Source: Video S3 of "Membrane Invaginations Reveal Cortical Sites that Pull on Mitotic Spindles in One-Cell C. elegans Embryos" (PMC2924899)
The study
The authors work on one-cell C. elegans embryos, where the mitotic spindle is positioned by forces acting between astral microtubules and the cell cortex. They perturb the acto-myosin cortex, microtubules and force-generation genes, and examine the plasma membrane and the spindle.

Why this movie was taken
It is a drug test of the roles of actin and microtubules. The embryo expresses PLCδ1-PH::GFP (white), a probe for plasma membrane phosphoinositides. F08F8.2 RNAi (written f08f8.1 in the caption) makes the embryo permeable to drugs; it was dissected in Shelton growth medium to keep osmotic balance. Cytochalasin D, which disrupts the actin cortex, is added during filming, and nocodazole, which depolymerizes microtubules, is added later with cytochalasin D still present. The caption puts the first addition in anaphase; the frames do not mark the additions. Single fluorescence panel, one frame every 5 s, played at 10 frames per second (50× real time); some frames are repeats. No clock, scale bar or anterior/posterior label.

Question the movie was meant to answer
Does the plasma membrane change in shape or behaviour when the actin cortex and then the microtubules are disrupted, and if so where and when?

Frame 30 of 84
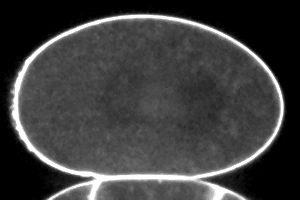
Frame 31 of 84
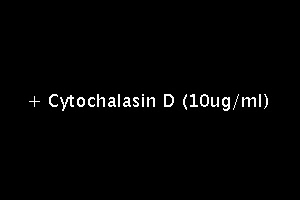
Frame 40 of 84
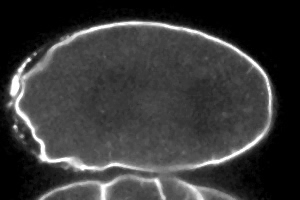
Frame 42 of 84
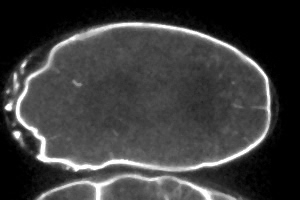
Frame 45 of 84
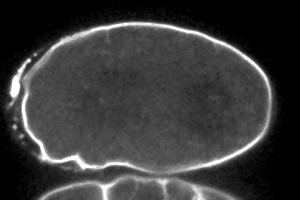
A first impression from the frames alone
Thin inward membrane tubes appear only in the cytochalasin D views and are gone after nocodazole. Seen: the membrane's inner face is smooth through frame 30. Straight PH::GFP lines point inward in frames 40-55, and no long ones appear in frames 66-84 although cytochalasin D is still present. Inference: an actin cortex normally stops microtubule-linked pullers from drawing out membrane, so tubes could be used as a map of single pulling sites. Limits: the cell shrank and then swelled in the same order, mitosis advanced, and filming gaps are hidden behind the cards.

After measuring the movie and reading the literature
Inward membrane tubes between two drug additions
In one filmed worm embryo, thin tubes of surface membrane point inwards after an actin drug and are not seen after a microtubule drug is added, which the source paper already reports for this very movie; cell volume and division stage changed too, so this embryo alone does not show the cause.

The tests that would settle the cause cannot be run on this file: it holds one embryo, hidden gaps, and no solvent, stage-matched or fixed-volume control. What follows separates what is seen from what is borrowed from the paper.

An egg cell's membrane is normally backed by a layer of actin. Here that layer is attacked first, and microtubules second. Title cards divide the film into three parts. In the first, the inner face of the membrane is free of lines. Under cytochalasin D, straight PH::GFP lines rooted in the membrane reach inwards, most clearly in frames 42-43 and 51-55. After nocodazole, with cytochalasin still present, none is seen. A strict line detector fires in 14 of 16 cytochalasin frames, 5 of 30 earlier frames and 0 of 19 nocodazole frames. Synthetic lines of contrast 25 were recovered at least 95% of the time in every part at that same threshold, but lines of contrast 15 only about a quarter of the time. So faint tubes could be missed, and a looser threshold does not separate the first two parts.

Two confounds are real. The cross-section falls about 17% and partly recovers in step with the tubes; within the cytochalasin part area and tube signal are uncorrelated, a weak test because area barely varies. The first part also looks pre-anaphase, when the paper finds no tubes even in weakened embryos, so it does not control for cytochalasin.

Other embryos carry the mechanism. Video S2 shows similar lines with nmy-2 RNAi; Video S1, which I first counted as a repeat, is ambiguous on closer view. No other movie repeats either drug. The paper reports 0 invaginations in 14 nmy-2(RNAi) embryos given nocodazole, and lower mean counts when pulling genes are depleted, though lin-5 is variable. The best explanation is that force generators draw membrane in along astral microtubules once actin resists less. That each tube marks one pulling site is an assumption, not something this movie shows. Osmotic slack may contribute.

Nothing in the finding is new. The paper states the sequence, cites this video for it, counts cytochalasin invaginations and names them a map of pulling sites. A later study uses them as a force read-out. What remains is a caveat: the volume change, which I did not find discussed.

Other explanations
1) Osmotic slack: the cell shrinks as tubes appear and swells as they vanish. For: same order in the only embryo; within cytochalasin frames area and detector response are not correlated (rho -0.28, p 0.30; count rho -0.17, p 0.53), but area varies only about 3% there, so this test is weak. Against as sole cause: Video S2's nmy-2(RNAi) embryo shows tubes without this drug treatment, and pulling-gene RNAi lowers counts. Sole cause about 4%; contributor here about 40%.
2) Mitotic stage: frames 1-30 look pre-anaphase, and the paper finds 0 tubes in metaphase in n=17, so the first absence is not a control for cytochalasin. It alone could explain the first absence, about 60%, and the second, about 15%, as elapsed time is hidden. It cannot explain the abundance under cytochalasin against untreated anaphase. Pole tracking to time anaphase failed.
3) Imaging artefact: about 2% for the tubes; medium and bright synthetic lines are recovered in all parts, but faint tubes in nocodazole cannot be excluded.
4) Failed endocytosis: about 3%. For: puncta 9-15 per frame in nocodazole against 2-8 in cytochalasin. Against: the paper saw no EEA-1 co-localisation.

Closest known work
PMC2924899 (source, opened): the same movie, observation and interpretation, plus genetic and solvent controls. Left as new: nothing in the finding; only the measured volume change, a caveat. PMC6214656 (opened at 'invagination'): uses such invaginations as a read-out of pulling force and cites the source; optogenetic recruitment rather than drugs. PMC3173474 (opened at selected words): acute nocodazole or latrunculin A in perm-1(RNAi) embryos; 'invagination' not matched. PMC6679585 (abstract only, not opened): PH-labelled foci are outward filopodia. Searches: checks.

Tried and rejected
Depth-averaged detector: failed to separate the parts. Line detector at threshold 8: fails for pre against cytochalasin. Area against tube response: no correlation, narrow range. Anterior/posterior counts: not reported, kinks contaminate. Spindle-pole tracking: too noisy. Video S1 as a clear repeat: withdrawn after a closer look. Puncta after nocodazole: not pursued, since focus, volume and time are uncontrolled. Neighbouring embryo not measured.

